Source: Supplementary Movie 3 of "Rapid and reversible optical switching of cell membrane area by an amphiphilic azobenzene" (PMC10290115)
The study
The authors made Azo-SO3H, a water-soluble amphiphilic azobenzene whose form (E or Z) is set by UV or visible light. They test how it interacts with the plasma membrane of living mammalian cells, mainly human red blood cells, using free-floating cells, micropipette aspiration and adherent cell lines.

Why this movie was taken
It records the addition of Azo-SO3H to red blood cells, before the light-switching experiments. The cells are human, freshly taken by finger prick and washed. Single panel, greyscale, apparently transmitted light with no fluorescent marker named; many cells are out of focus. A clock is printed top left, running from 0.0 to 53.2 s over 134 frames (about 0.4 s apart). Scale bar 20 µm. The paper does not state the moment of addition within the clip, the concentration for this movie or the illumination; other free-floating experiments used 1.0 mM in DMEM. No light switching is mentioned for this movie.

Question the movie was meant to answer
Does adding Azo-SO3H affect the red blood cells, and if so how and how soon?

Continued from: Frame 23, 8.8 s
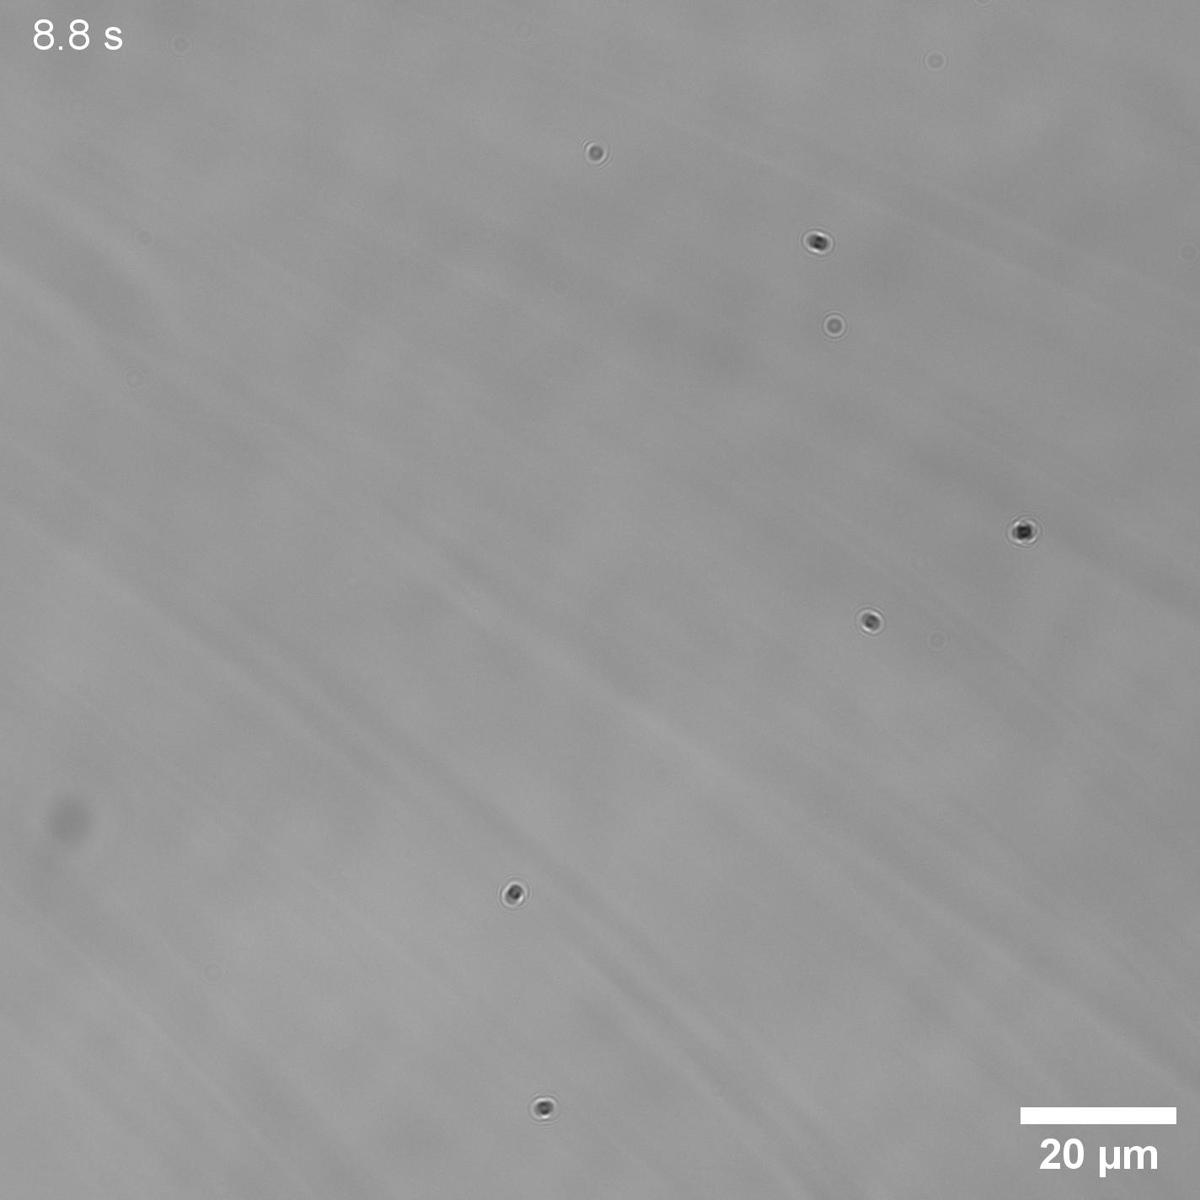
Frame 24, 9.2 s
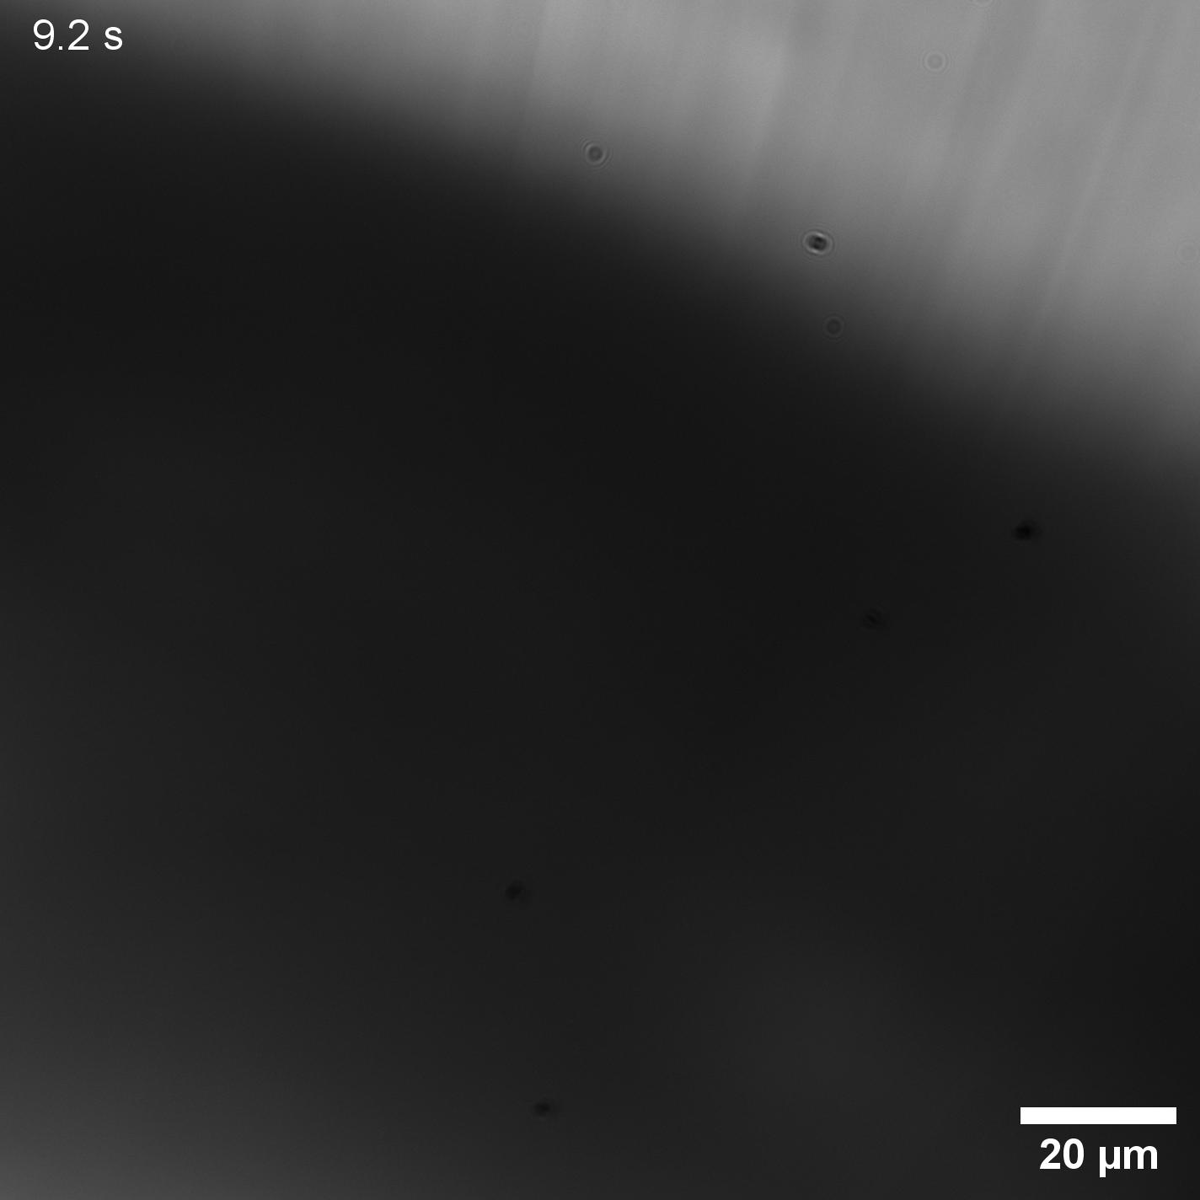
The red cells are still being swept through the chamber, and the flow carrying them has turned sharply. In the part of the field still lit, passing cells leave steep streaks, whereas 0.4 s ago the streaks ran along a shallower diagonal. This fits the surging, recirculating flow suggested earlier; the fixed specks cannot by themselves rule out some movement of the dish.

A soft-edged, nearly opaque shadow now covers most of the field. It is probably the pipette tip, or a bubble or disturbed liquid surface bending light away, well above the focal plane. Azobenzenes do absorb light, but a mixing plume of Azo-SO3H would be unlikely to black out the field this completely, so the shadow does not show the compound arriving. It does strengthen the idea that liquid is being handled right above the cells.

No cell can be resolved, so membrane shape and lysis remain unreadable.

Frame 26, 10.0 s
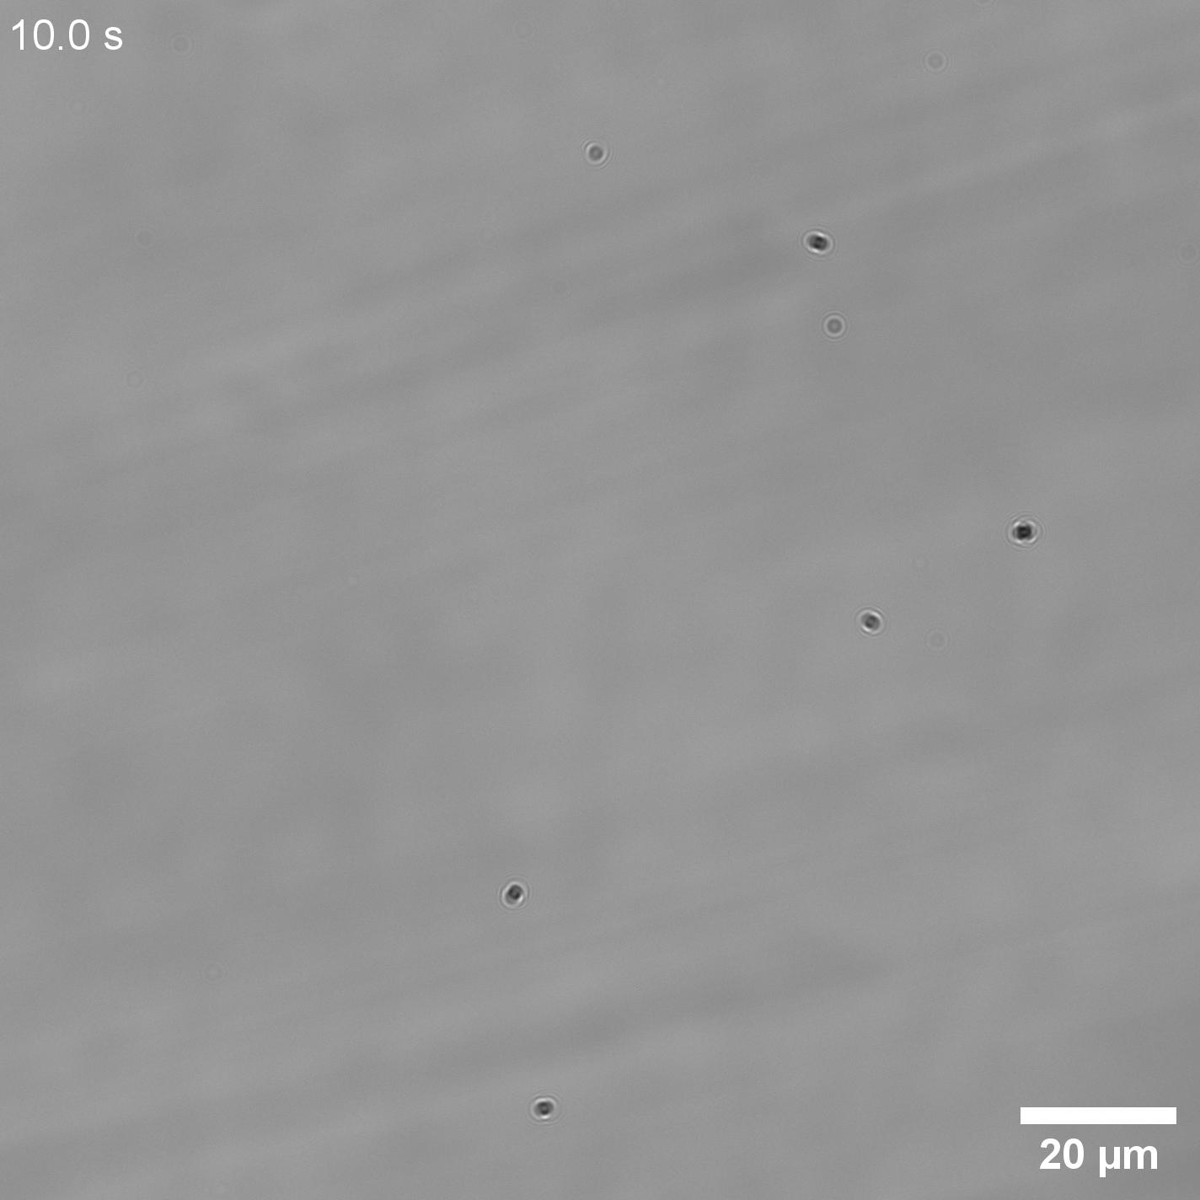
The red cells are still held in suspension by the flow, and no settled cell is in view. The shadow is gone by 9.6 s, when passing cells give only a vague mottling. At 10.0 s they again leave faint, broad streaks, now along a shallow diagonal rather than the steep line at 9.2 s, so the fluid has turned once more. The breadth and faintness of the streaks suggest cells well away from the focal plane. Some streaks run for tens of micrometres within one exposure, far faster than red cells sink (about 1–2 µm/s in other work), so resettling probably has to wait for the flow to die down.

The shadow's abrupt loss favours a pipette or liquid surface moving away over a lingering cloud of absorbing Azo-SO3H. No ghosts are recognisable, but lysed cells could have been swept away or lie out of focus. Membrane shape remains unreadable.

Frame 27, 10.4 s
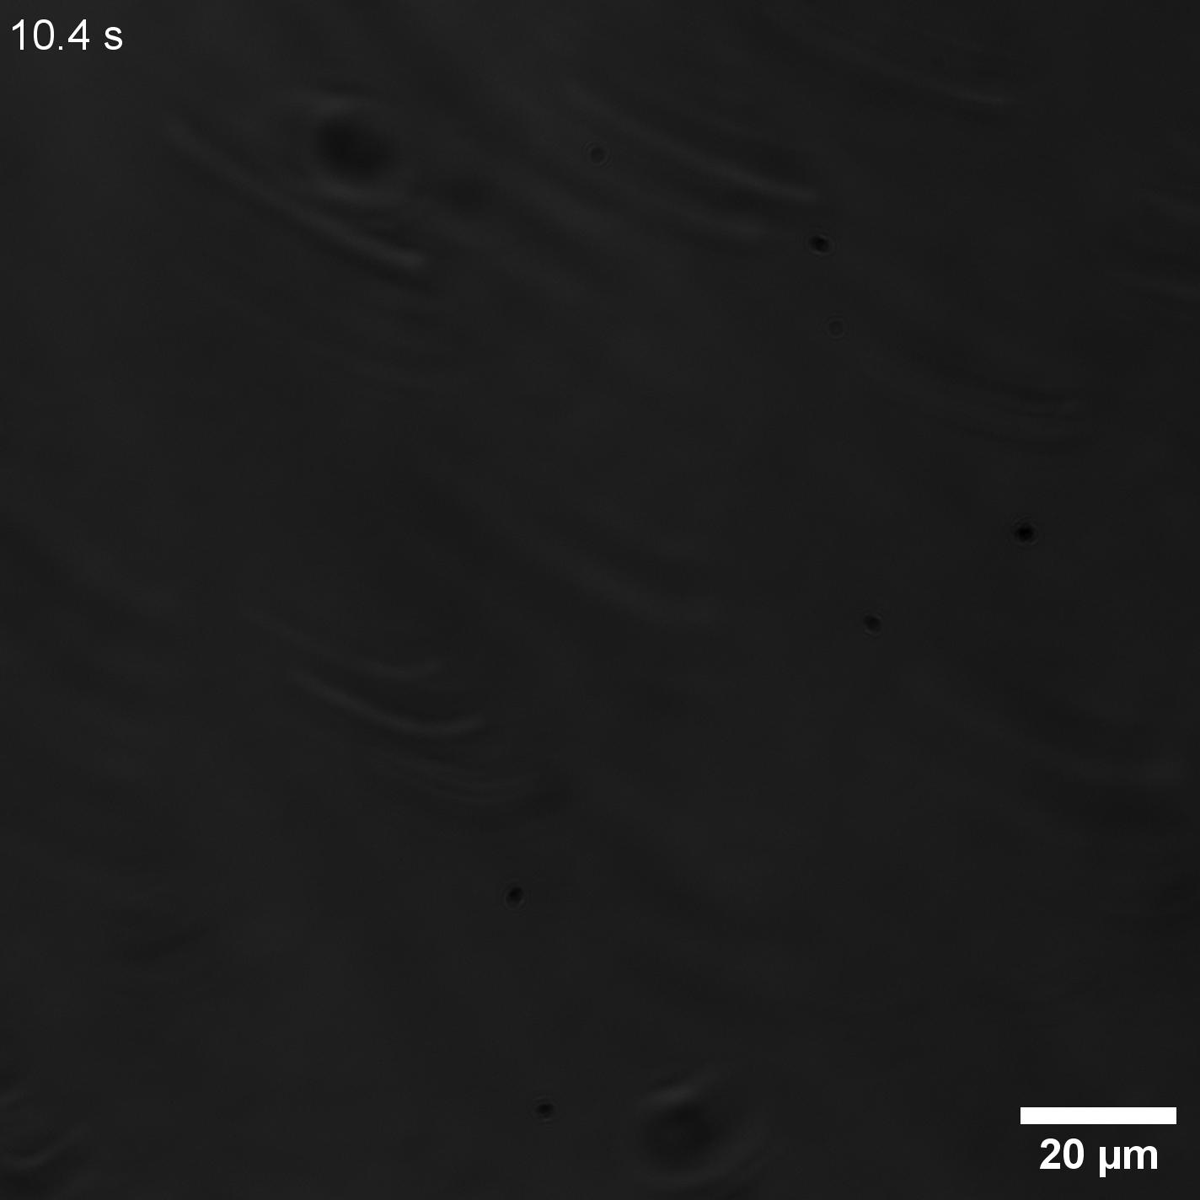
The red cells are still being carried in suspension while the flow swings round again, but some are now close to the focal plane. Their streaks are sharper than 0.4 s ago, some showing paired lines. The streaks bend into similar arcs across the field, as if the whole fluid layer turned within one exposure instead of circling a small local vortex. Many arcs are about 25–35 µm long, so the flow is still too fast for settling.

One cell, the last of a close row of three streaking bodies, leaves several fine parallel lines instead of one smooth pair of rims. Spicules spread over its surface would draw such lines, so it may already be crenated, in contrast to the smooth streaks at 6.4 s. Rim and dimple edges could also add lines, so this is only a hint.

Two blurred round bodies, each about 10 µm across, barely smear. They are probably red cells in slower fluid near the glass, although a leukocyte is possible. They look compact and unlysed, but defocus hides any spicules or loss of the dimple.

The light has dropped almost evenly, so my suggestion that the pipette or liquid surface had moved away was premature. Absorption by Azo-SO3H alone is unlikely to dim everything this abruptly, so its arrival remains unseen.

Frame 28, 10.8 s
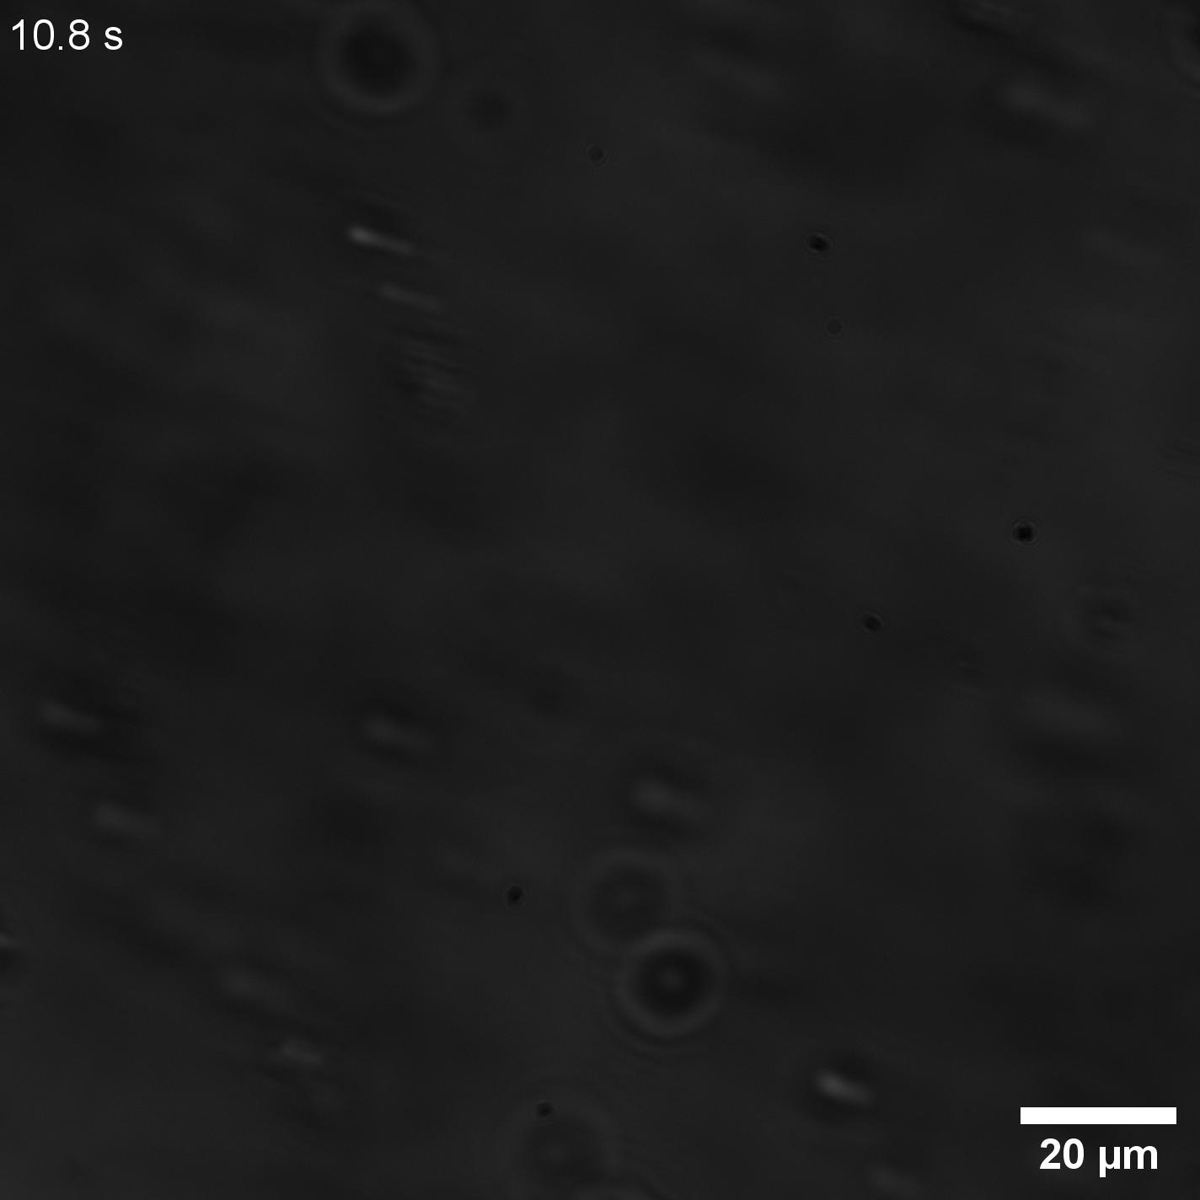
The red cells are slowing in suspension as the flow loses strength, and one now looks crenated. Their streaks shorten from about 25–35 µm to roughly 7–9 µm within 0.4 s and become straight and nearly parallel, so the turn seen at 10.4 s has given way to a weaker drift, though another surge could follow.

The row of three bodies seen at 10.4 s keeps its order, so its last cell can be matched. It is again split into several fine parallel lines across a width of about one cell. Spicules smeared over a short distance would look like this, which strengthens the hint at 10.4 s and would place crenation of this cell within about 5 s of the main flow pulse. The likely cause is Azo-SO3H entering the outer leaflet, but a cell already altered at the outset cannot be excluded.

Several round bodies, about 9–10 µm across with concentric defocus rings, hardly smear at all. They look compact and unlysed, as whole red cells out of focus would. A leukocyte or a red cell already rounded into a sphere is possible, but rings this blurred cannot reveal spicules or a dimple. My earlier placing of such bodies in slow fluid near the glass now looks doubtful, because they are more defocused than some cells that still streak; probably the flow differs between layers.

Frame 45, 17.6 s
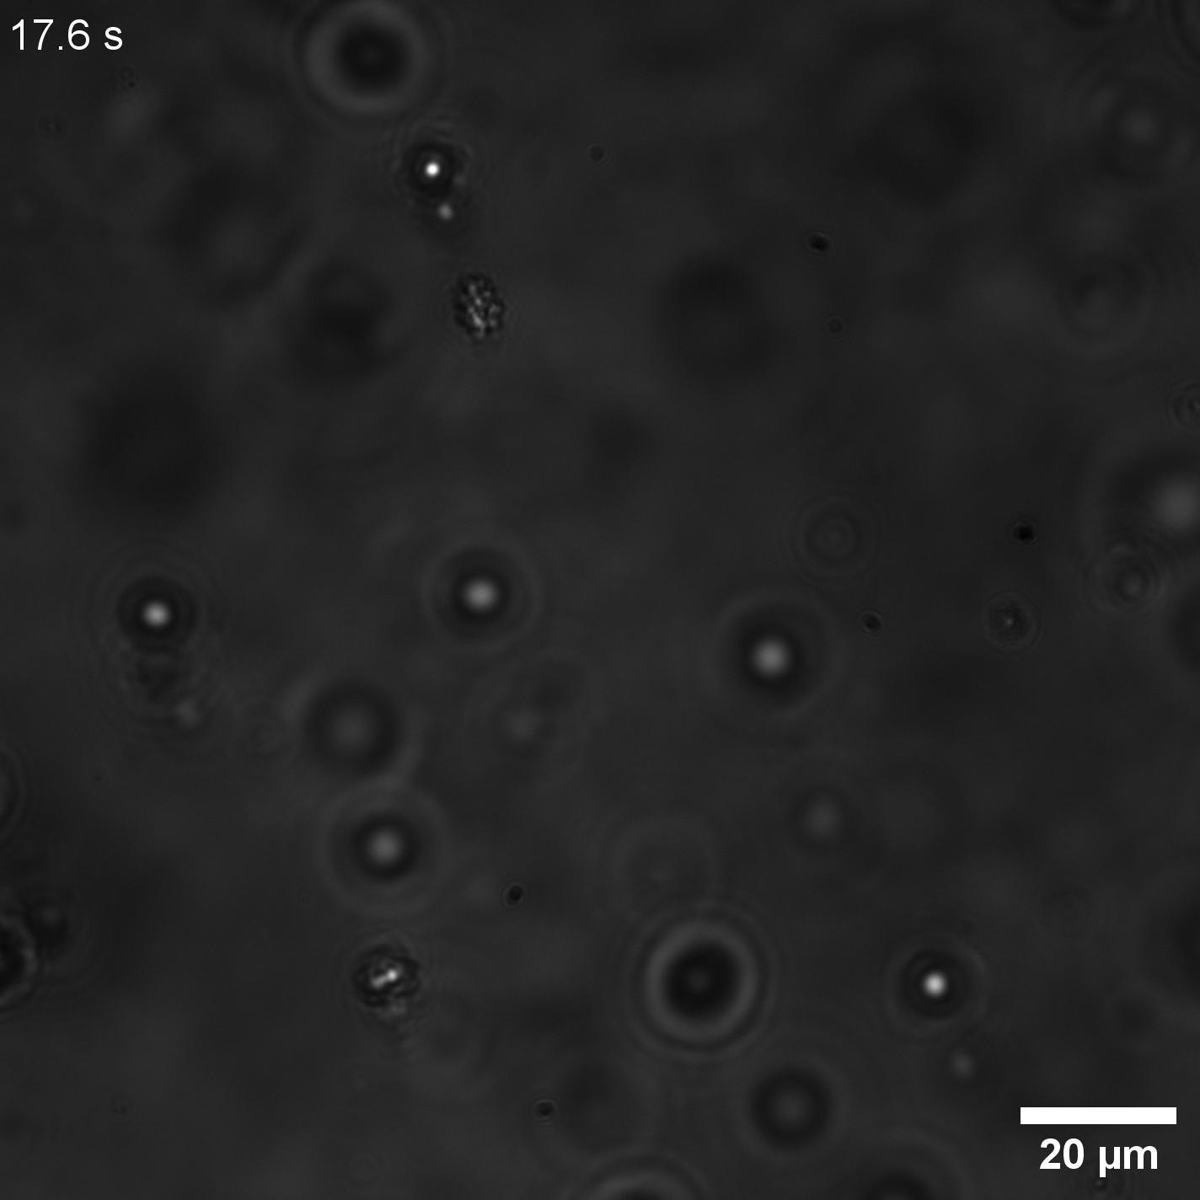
The flow has died down, and the red cells now readable are no longer smooth discs. The striped cell of 10.8 s is lumpy at 11.2 s and, once it slows at 11.6–12.0 s, is densely speckled and about 7 by 9 µm, as a finely spiculated cell would be. By then a second cell is equally speckled, a third has a bumpy interior and another a rough outline around a bright bar. Several compact cells focus light to a central spot, as rounded, haemoglobin-filled cells would, though defocused discs could look similar. This fits Azo-SO3H expanding the outer leaflet and driving crenation towards sphero-echinocytes within about 6 s of the main flow pulse. No cell is seen changing, however, few are in focus, and altered cells existed at the outset.

The cells drift slowly, about 15 µm in 5.6 s, and some spots tighten, perhaps as cells sink toward focus. I doubted too quickly that the ringed bodies lie near the glass: one stays almost still while others drift, with reversed defocus contrast.

